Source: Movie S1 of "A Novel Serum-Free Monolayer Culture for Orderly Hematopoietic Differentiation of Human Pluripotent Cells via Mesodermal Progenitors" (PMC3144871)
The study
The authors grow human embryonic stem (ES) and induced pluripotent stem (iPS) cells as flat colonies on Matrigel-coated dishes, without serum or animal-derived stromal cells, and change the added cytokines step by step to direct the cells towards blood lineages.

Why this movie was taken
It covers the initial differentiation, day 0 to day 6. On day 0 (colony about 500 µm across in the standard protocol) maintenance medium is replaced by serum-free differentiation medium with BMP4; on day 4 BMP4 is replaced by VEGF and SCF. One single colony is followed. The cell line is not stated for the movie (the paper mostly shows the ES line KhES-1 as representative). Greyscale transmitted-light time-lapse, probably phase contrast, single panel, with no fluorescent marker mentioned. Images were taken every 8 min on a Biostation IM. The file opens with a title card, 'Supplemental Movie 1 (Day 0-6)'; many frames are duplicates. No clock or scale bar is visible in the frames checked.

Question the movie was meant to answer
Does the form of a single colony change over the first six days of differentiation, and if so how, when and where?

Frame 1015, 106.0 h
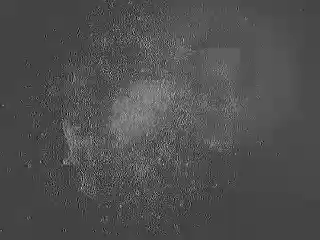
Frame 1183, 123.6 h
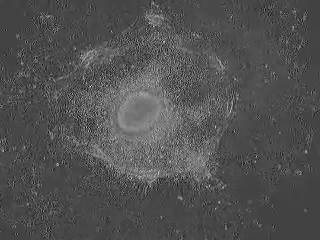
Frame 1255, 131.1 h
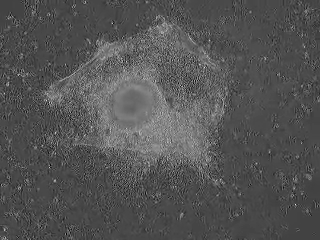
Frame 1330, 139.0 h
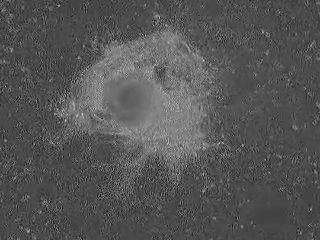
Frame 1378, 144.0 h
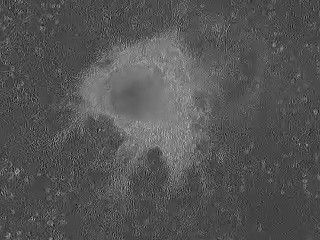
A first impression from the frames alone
Connected sheet withdraws and exposes a field of separate cells, as if an epithelium overlies a migratory layer. Seen: from about 120 h the lower edge moves inward and the vacated ground holds many separate cells, not bare matrix. Similar cells already lie beyond the sheet. Inference: loosened cells may have ingressed or crawled beneath a still-epithelial roof, which then slides off them. That would resemble primitive-streak-like ingression in a flat culture. Inward migration by outside cells or cells dropped from the edge could look the same.

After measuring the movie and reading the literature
Retreating stem-cell sheet exposes loose-looking cells
In the one colony filmed, the lower edge of the connected sheet pulls inward around day 5 and leaves cell-like texture behind while material farther out drifts outward; the movie cannot show whether the exposed cells lay under the sheet or came off its edge.

Whether cells lay beneath the sheet cannot be settled here: the movie has no depth and cells are too small to track back. It shows one colony, and Movie S2 continues that same colony, so nothing is independently repeated.

A human pluripotent colony under BMP4, then VEGF and SCF, spreads for four days and then changes form. The first reader suggested that an epithelial roof slides off ingressed cells.

The lower edge does withdraw: between frames 1120 and 1201 it moves inward in 14 of 14 measured columns, by 2-27 pixels. Afterwards only 9 of 14 keep moving in, and fans grow outward elsewhere. Total sheet area does not fall, so this is local withdrawal, not shown shrinkage of the whole sheet.

The codec erases faint texture between keyframes. At keyframe 1201 the vacated lower ground is fully textured (SD 20.1, none bare), against 11.0 just beyond and 0.0 in an empty corner. Keyframe 1351 cannot confirm this, because the corner had also gained texture. The upper left and right margins lack such a test.

Just inside the lower edge, motion is inward in 4 of 4 time windows. Twenty pixels outside it is outward on average in 4 of 4, clearly in 3. Twelve pixels outside it is nearly still, and inward in the first window. The wider field drifts outward, weakly at the top. Inflow from outside is therefore unlikely to be the main source, though a minority contribution remains possible.

Two readings remain. One tissue may have parted, with outer cells staying or crawling from the margin (about 0.55), or a lower layer may have been uncovered (about 0.30). For parting: loose texture lies outside before retraction, the bright edge forms within an already spread disc, and two hand-picked bodies leave the edge outward. Against it, the vacated ground is more textured than ground farther out, although fans may add to that. A search for a second motion inside the sheet found none, but would have missed a faint layer. Ingression in the strict sense has no direct evidence and is not excluded.

The paper reports marginal loosening and a stratified plateau surrounded by monolayer cells, and Figure 1c shows that endpoint. The passages found do not describe opposed motion. Outward spreading of edge cells is known in iPS colonies (PMC10064534), and bilayer formation with retraction in RAS-transformed epithelium (PMC8514103). Z-sections with mosaic nuclear labels would decide it.

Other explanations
1) Pre-existing lower layer uncovered by a sliding sheet (the first reader), about 0.30. For: opposed motion across the edge and occupied vacated ground at keyframe 1201. Against: 0 of 9 averaged correlation maps inside the sheet (three distances, three windows) shows a second near-zero or outward peak. This is weak: in synthetic overlays a separate peak appeared only at equal contrast, a shoulder at 0.7 and nothing at 0.2 or 0.4. The notch opened over smoother ground, but part of that was compression. Primitive-streak-like ingression specifically: about 0.10, a subset of this rival; no direct evidence.
2) Cells moving in from outside, about 0.08. For: inward drift 12 px outside in frames 1110-1145 and 3-29% of blocks inward at 20 px. Against: outer material moves outward on average in all windows.
3) Texture made by compression or focus, about 0.07. For: the corner gains texture by 1351, from cells or coding. Against: at 1201 the corner reads 0.0 and vacated ground 20.1.

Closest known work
Nearest mechanism: PMC8514103 (opened, passages): RAS-induced MCF10A islands form two layers with different cadherin and tension, then the bilayer retracts by active dewetting; confocal proof, different cells.
Nearest system: PMC3144871 (source, opened): same colony; marginal loosening and plateau-plus-monolayer endpoint.
PMC10064534 (opened, passages): human iPS colonies; edge cells flatten and migrate away, centre stays epithelial, multilayers at the boundary; no later retraction in the passages read.
PMC6130871 (opened, passages): human iPS mesendoderm cells dissociate and speed up, migrating randomly; no sheet.
PMC7728446 (opened, passages): BMP4 human ES gastruloids with EMT markers; confined, about 44 h.
PMC3508926 (opened, passages): spontaneous human EMT marked by PTK7; no matching movement in the passages read.
Left as new: the measured opposed motion across a locally retreating lower edge, in one colony.

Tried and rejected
Texture-lag test between keyframes: rejected as an occupancy measure because the bare fraction jumped to zero at keyframe 1201. Keyframe 1351 as a second occupancy test: rejected because the corner control had gained texture (14.7). Sheet area as a measure of contraction: did not fall. Search for two superposed motions: one peak only, insensitive to a faint layer. Notch as evidence against a lower layer: weakened by texture regained at 1201. S2 as a repeat: same colony. Single-cell back-tracking: not attempted; cells are not resolved.

